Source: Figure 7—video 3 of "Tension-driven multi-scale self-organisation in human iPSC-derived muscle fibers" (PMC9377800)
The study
The authors differentiate human iPSC-derived myogenic precursors into muscle fibers on flat Matrigel-coated dishes, and examine how fibers, bundles and sarcomeres form and what part mechanical forces play.

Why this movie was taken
It is a laser nano-surgery test. A pulsed near-infrared laser is focused to a point, intended to cut individual myofibrils inside a living fiber while sparing the rest of the cell. Three panels, labelled in the frames, each show a point cut: immature (top), transitional (middle) and mature (bottom) myofiber, stages the authors assign by morphology. Greyscale spinning-disc fluorescence of a tagged sarcomere protein; the marker is not stated for this movie. In the paper's related line cuts, immature fibers carried mKate2-α-actinin2 and transitional and mature ones GFP-titin, so probably the same here. 100 ms per frame; printed clock 0.0 to 5.9 s; many file frames are duplicates. The exact moment and site of each cut are not marked in the frames supplied. Printed scale bar 10 µm (the caption says 100 µm).

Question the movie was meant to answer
How do the labelled structures near the cut, and the rest of the fiber, behave after a point cut at each stage?

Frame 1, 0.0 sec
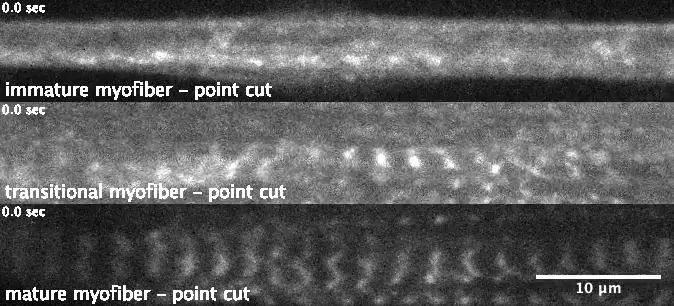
These are muscle fibers at three stages of building their contractile machinery. In a finished myofibril, sarcomeres are joined end to end: α-actinin crosslinks opposing actin filaments at each Z-disc, myosin pulls on the actin, and titin runs elastically from Z-disc to M-band. Tension therefore passes along the chain, and neighbouring myofibrils are coupled sideways, partly by desmin filaments.

The immature fiber has little sarcomeric order yet: its marker (probably α-actinin) is mostly diffuse, with irregular elongated clusters strung along one edge of a fiber about 4-5 µm wide. The transitional fiber (probably titin) has assembled a short row of compact, evenly spaced spots, flanked by less ordered material. The mature fiber carries a long series of transverse bands, several bowed or chevron-shaped, which suggests laterally aligned myofibrils slightly out of register or unevenly pulled. Repeats in both older fibers are about 2.6 µm by the printed bar, plausible for sarcomeres; a 100 µm bar would make them impossibly long.

The point cut asks whether these structures bear tension and how locally it is held: a loaded, weakly anchored myofibril should recoil, while lateral coupling should confine the damage. No gap or recoil is evident yet, so this frame serves as the reference, although one still image cannot reveal tension.

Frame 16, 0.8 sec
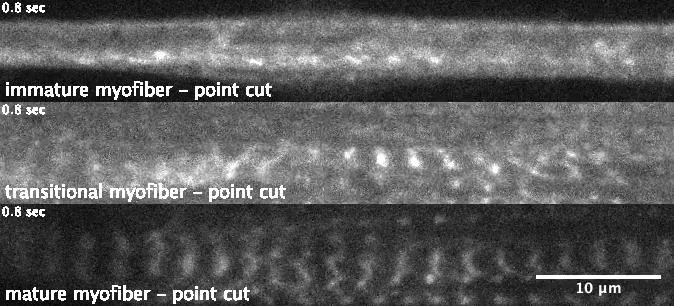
All three fibers hold still over these 0.8 s: the immature fiber's clusters, the transitional fiber's evenly spaced spots and the mature fiber's bowed bands keep their positions and spacing, and the small changes in brightness are no larger than frame-to-frame noise. No gap opens and no sarcomere repeat shortens, so there is no visible twitch or recoil.

Stillness does not mean the myofibrils are slack. A chain under steady tension also stays put while the pull on each Z-disc is balanced from both sides, and only breaking that balance would reveal the load. In other cells, cut stress fibers begin to retract within a fraction of a second, so a tense, weakly anchored myofibril severed in this interval should probably have shown some displacement. Either the cuts have not yet happened, or they have had no detectable effect; the frames cannot separate these. The quiet baseline should make any later local displacement easier to attribute to the laser rather than to spontaneous contraction.

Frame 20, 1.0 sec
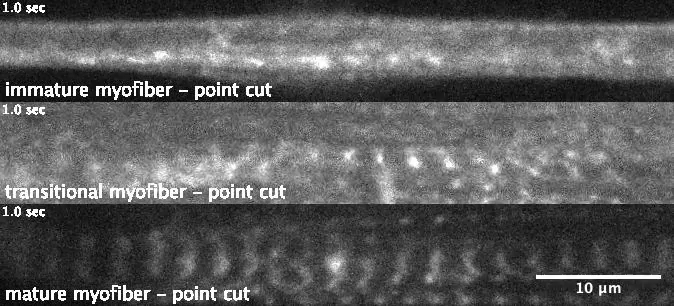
The laser has probably just struck all three fibers: at 1.0 s each shows an abrupt local signal absent 0.1 s earlier. This settles the earlier uncertainty, since the cuts most likely had not happened by 0.8 s. In the immature fiber a compact flash appears on the row of clusters, and in the mature fiber one sits on a single transverse band. Tagged protein could hardly accumulate this quickly, so the flashes are probably light excited by the pulse itself.

In the transitional fiber, one spot of the row shrinks and a diffuse streak runs from it toward the lower side. The spot may have lost labelled protein, but the streak could be laser light or displaced material; one frame cannot distinguish them.

Neighbouring spots and bands keep their spacing, with no visible recoil. That fits a local injury and lateral anchoring, but also low tension or a response slower than this first frame, so severing is not yet proven.

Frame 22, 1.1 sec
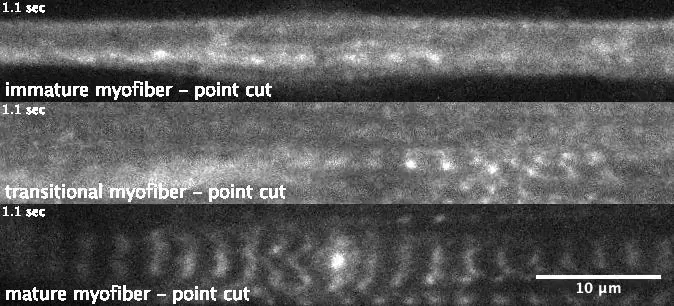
The three stages now respond differently to the injury. In the immature fiber, the flash has gone and a dark break of roughly 2 µm separates clusters that barely move. Bleaching of the marker or a real cut could both look like this, but there is little sign of stored tension along the row.

The transitional myofibril responds asymmetrically. The streak has vanished, so it was probably laser light. The spots from the struck one leftward fade and smear, and faint patches that appear to be the same repeats lie about 0.5-1 µm further left. This probably means that a loaded chain was released and its left part recoiled, perhaps because its less ordered side is more weakly anchored; bleaching or defocus could contribute to the fading. Spots to the right stay sharp, but most of them shift together by about 0.2-0.3 µm toward the cut. A freshly released end should move away from it, so these spots were probably still being tugged by material on the left, or their fiber was starting to shorten.

In the mature fiber, the struck band glows brighter and wider, from continued irradiation or altered, light-emitting material, while neighbouring bands have moved by 0.3 µm at most. Lateral coupling may be holding them, but the glow hides whether the myofibril is severed.

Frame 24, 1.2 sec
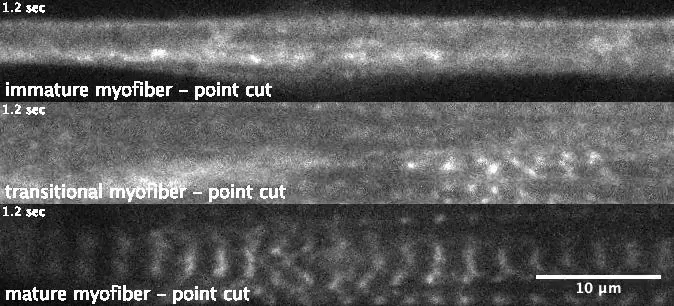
The transitional myofibril's left part keeps recoiling fast. The gap between its first sharp spot and the nearest faint leftward repeat grows from roughly 3 to nearly 5 µm in 0.1 s, as the freed repeats move left and blur into a streak. Bleaching alone would not carry the repeats away, so this supports a severed chain that was under tension. The nearest right-hand spots have not yet retreated, while those farthest from the cut have crept about 0.4 µm toward it. The right side is therefore not simply recoiling; it may be held by attachments, or beginning to shorten within itself.

The mature fiber's glow has vanished, so it was at least partly laser light. The struck band is now dim and fragmented, from cutting or bleaching, and recoil has begun on its right: the two nearest bands have shifted about 0.6 and 0.5 µm away, the next only 0.1-0.2 µm. Bands to the left have hardly moved. A displacement that fades from band to band is what a released chain would show as its tension change spreads outward against drag and lateral links.

The immature clusters show no clear retraction around the dark break, which suggests little stored tension or a strongly damped row.

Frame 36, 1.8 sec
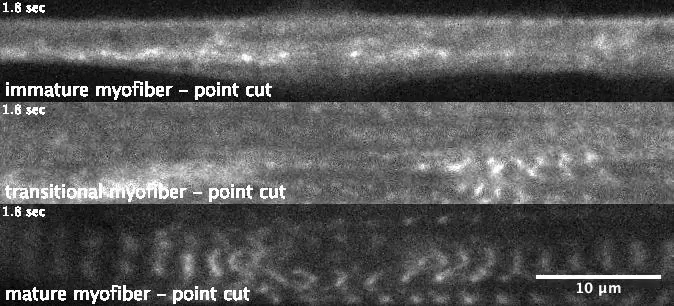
The mature myofibrils are now recoiling from the cut on both sides. Over 0.6 s the core of the struck bundle empties to a gap of roughly 10 µm. The bands just right of the cut moved fastest, about 0.6-0.9 µm per 0.1 s, only at 1.3-1.5 s, after the glow had gone. A purely elastic chain cut all at once should be fastest at the start, so its filaments probably gave way progressively, or contraction joined in. The nearest bands crowd and curl, the first distinct ones on the right shift by nearly 2 µm, and distant bands move 0.5 µm or less. Shortening is thus largest near the cut, probably through elastic titin and continued myosin pulling. Myofibrils along the lower edge still bridge the gap, so the cut spares parallel units, although these and the ones above have moved about 0.3 µm to the right.

The transitional myofibril's left remnant retreats as a faint streak, and its first right-hand spot now shifts about 1 µm away from the cut. Spots beyond a bright junction about 6-7 µm further right instead move 0.5-0.9 µm toward the cut. The right side is therefore gathering toward this junction from both sides, which passive recoil alone does not predict; local contraction is a likely guess.

The immature row also separates slowly, by about 1-2 µm, so there was modest, damped tension as well as any bleaching. The right part of that fiber bows sideways by about 0.5 µm.

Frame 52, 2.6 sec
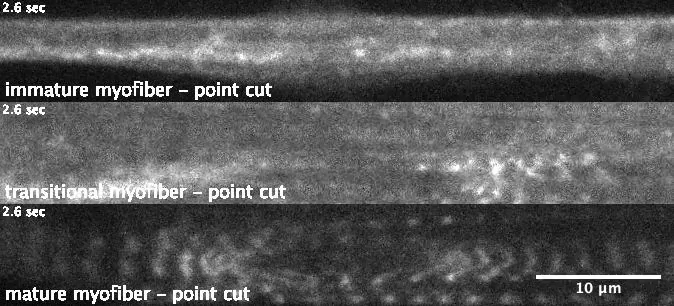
The mature bundle is still pulling itself apart at the cut, now more by creep than by snap. The emptied core widens to roughly 13-15 µm. On the right, the two distinct bands closest to the cut move about another 1.5-1.8 µm away, bands two or three repeats further out 0.9-1.1 µm, and the most distant in view still about 0.7 µm. The graded steps mean that the sarcomeres between them shorten, yet even sarcomeres more than 20 µm away are now being carried along. On the left, movement stays near the broken end. The nearest repeats on both sides collapse into a blurred mass. Elastic titin and myosin sliding could both drive this, against drag from lateral links. Myofibrils above and below keep their spacing and shift together by only about 0.3 µm, and the lower ones still bridge the gap. Oblique bands joining them to the retracted core suggest shear, with some lateral coupling still holding.

The transitional myofibril has nearly stopped: its first right-hand spot barely moves and the left streak retreats by only about 0.5 µm, so its released tension is probably largely spent or balanced by attachments.

The immature gap widens only by about another 1 µm, with the fiber outline intact, consistent with weak, damped tension.

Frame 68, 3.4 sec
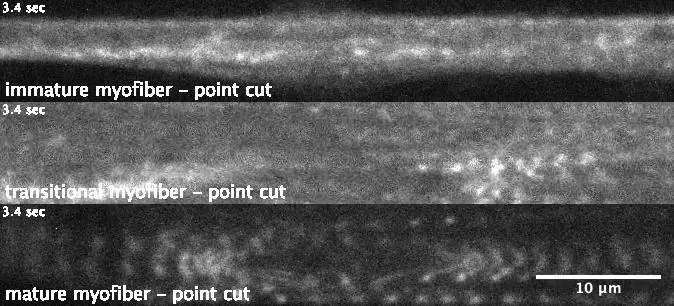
The mature bundle is still relaxing, but more slowly, while the two younger fibers have essentially come to rest. Right of the mature cut, the nearest distinct bands move roughly another 1 µm away, compared with 1.5-1.8 µm over the previous 0.8 s, and bands as far as the edge of view still move about 0.7 µm. The retraction on this side has thus spread along the whole visible chain, sliding it past its neighbours, rather than staying at the broken end. On the left, the collapsed sarcomeres pack closer together while bands further out barely move, so shortening there is confined. This slowing fits a released elastic chain settling against drag and yielding lateral links, with falling titin tension probably contributing. Continued myosin pulling could also sustain the creep. Myofibrils above and below shift only about 0.2 µm, and the lower ones still bridge the gap, so they probably now carry load past the injury.

The transitional myofibril's sharp spots and left streak hold almost still, as do the immature clusters on both sides of their gap. Neither gap closes, so no elastic return or repair is visible. Stillness here means a new force balance, not necessarily zero tension.

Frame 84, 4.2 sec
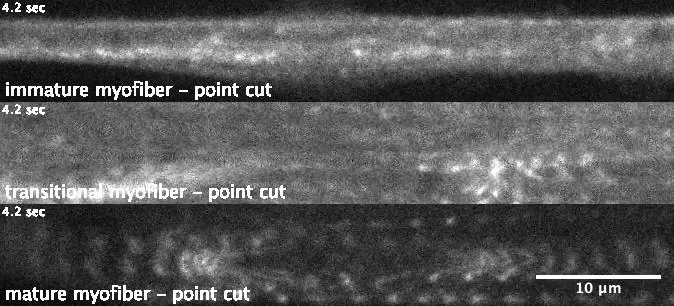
The mature bundle is still creeping apart, but more slowly, and only here is there clear movement. Right of the cut, the nearest distinct bands shift roughly another 0.8 µm away, and every band out to the edge of view follows by about 0.5 µm, while the innermost repeats blur further into the collapsed mass. The nearest distinct bands are now only about 1.5-1.8 µm apart, against 2.6 µm at rest, and spacing recovers to about 2.5 µm some five repeats further out. Several intact sarcomeres therefore share the shortening, and those beyond are carried along at nearly normal length. The left mass barely changes.

This decay fits a released chain settling against drag and lateral links, but titin is unlikely to be the only motor. In isolated rabbit myofibrils, sarcomeres go slack at 2.1-2.3 µm (PMC4832248). If human fibers are similar, and the bands are not merely tilted, sarcomeres this short are probably being pulled by myosin. Myofibrils above and along the lower edge move by only about 0.1 µm, so the fiber as a whole does not contract or tear.

The transitional spots and immature clusters remain still and their gaps stay open, which supports a lasting force balance and shows no re-joining on this timescale.

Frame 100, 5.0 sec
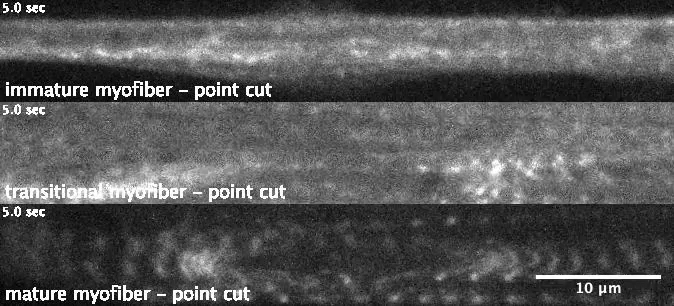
The mature bundle is still settling away from the cut, in slow creep with no new snap. On its right side, the nearest distinct bands move about another 0.4-0.5 µm, and bands out to the edge of view move almost as much, about 0.35 µm. Spacing between the nearest bands hardly falls any further. The chain is therefore no longer mainly compacting near the cut; it slides nearly as one piece past the flanking myofibrils, which move only about 0.1 µm. The shortening that feeds this slide must lie mostly beyond the view. The left mass retreats only slightly, so the two ends are relaxing unequally, probably because of different anchorage or lateral coupling.

Such a long tail suggests that elastic recoil alone is not setting the pace. Drag and gradually yielding lateral links probably slow it, and residual myosin pulling may sustain it. The myofibrils bridging the gap keep their spacing, so they are not visibly giving way under any load passed to them.

The transitional spots stay at rest. The immature clusters right of the gap drift about 0.2-0.3 µm toward the cut, as does the fiber beyond them, while those on the left move about 0.1 µm in the same direction. The gap stays open.

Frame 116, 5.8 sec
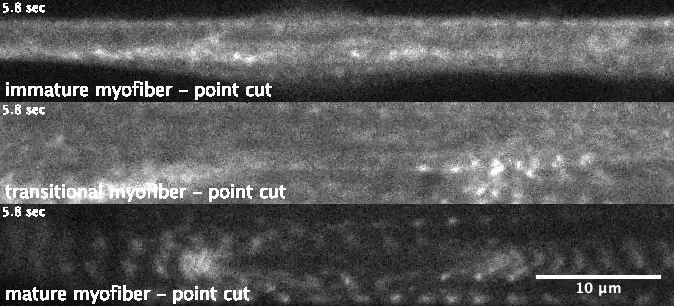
The mature bundle is approaching its new force balance. All the distinct bands right of the cut, near and far, move together by about 0.2-0.3 µm, while the flanking myofibrils move 0.1 µm or less. The chain thus still slides slowly past its neighbours as a unit, without further crowding. Recoil has therefore gone from micrometres within the first second to a slow residual slide, with no re-extension. This fits released tension being spent against drag and remaining attachments, while sustained myosin force may keep the nearby sarcomeres short. Myofibrils above and below the emptied core keep their repeats, so the injury has not spread through the fiber.

The transitional spots do not move. The immature clusters right of the gap, with the fiber beyond them, again drift about 0.2-0.3 µm toward the cut while those on the left move less. That gap narrows slightly but stays open; slackening of the fiber, or drift, could do this, and it is too little to count as repair.

Across the movie, the motion was largest and longest in the mature bundle, fast but brief and asymmetric in the transitional myofibril, and smallest in the immature row. That may reflect more stored tension with maturity, but one cut per stage, with different damage and anchorage, cannot establish it.

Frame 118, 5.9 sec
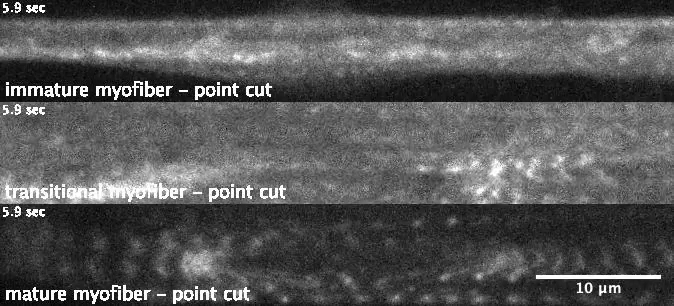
All three fibers hold their post-cut state over this last 0.1 s. Brightness flickers in the immature clusters and transitional spots, but no structure moves detectably, and an interval this short could not reveal the mature bundle's slow residual creep anyway.

The injury remains internal. The mature core is still empty over roughly 20 µm between its collapsed ends, yet the myofibrils alongside keep their repeats, and the immature fiber's outline is intact. The uninjured rows have not shortened, so there is no fiber-wide contraction, but local contraction cannot be dismissed. In fly muscle, small laser lesions without visible rupture raised calcium, supposedly from damaged internal stores, and made fibers with early myofibrils contract (PMC5399620). Nearest the mature cut, the distinct bands on the right sit only about 1.4-1.8 µm apart, probably shorter than titin alone would pull them, so the likeliest account is elastic recoil plus local myosin shortening. Calcium was not imaged.

The gaps stay open, so the myofibrils show no re-joining within about 5 s. In stem-cell-derived heart muscle cells, most single ablated Z-discs recovered within 5-24 h (PMC6403391), a far smaller injury and a far longer time than this movie can test.

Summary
Myofibrils carry tension through sarcomeres joined end to end, where myosin pulls on actin anchored at Z-discs and titin acts as a spring. Lateral links share that load with neighbours. All three fibers stayed quiet until 0.9 s, and at 1.0 s abrupt flashes probably marked the laser pulses.

The immature row opened a dark break by 1.1 s that widened by about 2-3 µm, settling by about 3 s; its right side later drifted back about 0.5 µm. In the transitional myofibril, the left remnant faded and retreated by several micrometres within about 0.7 s. The nearest right-hand spot moved only about 1 µm, and spots farther right moved toward the cut. The mature myofibrils opened a gap of about 10 µm by 1.8 s, 13-15 µm by 2.6 s and 20 µm by 5.9 s. On the left the collapse stayed within several repeats; on the right the whole visible chain slid past its neighbours. Myofibrils alongside stayed continuous, and nothing re-joined. Elastic recoil, probably with local myosin shortening, fits this best.

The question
At all three stages the labelled structures parted at the cut while the fiber around them stayed in one piece. The immature row parted modestly, the transitional myofibril recoiled fast and unevenly, and the mature ends retracted farthest and longest while neighbouring myofibrils bridged the gap. The frames at 1.1, 2.6 and 5.9 s show this best. The movie answers clearly that the structures bear tension and that intact parallel myofibrils limit the damage. It answers only partly how stages compare: there is one cut each, markers probably differ, cut sizes are unknown, and the transitional left end is too blurred to measure well. In the paper's line cuts an immature fiber opened a gap of about 33 µm by 5.9 s, in the same range as the older fibers, so the small point-cut recoil here need not mean low tension; uncut parallel structures may hold it.

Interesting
1. The mature left end brightens and rounds into a compact ball by 5.9 s, and distinct bands at the right end sit about 1.4-1.8 µm apart, below the 2.1-2.3 µm slack length of rabbit myofibrils (PMC4832248). Calcium-triggered myosin contraction could do this, as could buckling and tilt. Moderate confidence in the spacing, low in the cause; repeat with a calcium reporter and blebbistatin.

2. The transitional right side gathers toward a junction about 6-7 µm from the first spot: nearer spots move away from the cut by 0.4-1.4 µm, farther ones toward it by 0.4-1.3 µm. The junction itself barely moves. Passive recoil does not predict this reversal; local contraction around an anchor could. Good confidence in the pattern, low in its cause; label desmin and costameres, and block myosin.

3. Outer bands left of the mature cut and the rows above and below it all shift about 1 µm rightward, starting only after the cut. Unequal pull on the whole fiber or stage drift could cause this. Relative to those rows, the innermost trackable bands retract about 5 µm on each side, and right-hand bands more than 20 µm away still slide about 2 µm, so drift cannot explain the spread. Good confidence in the shift; track substrate beads.

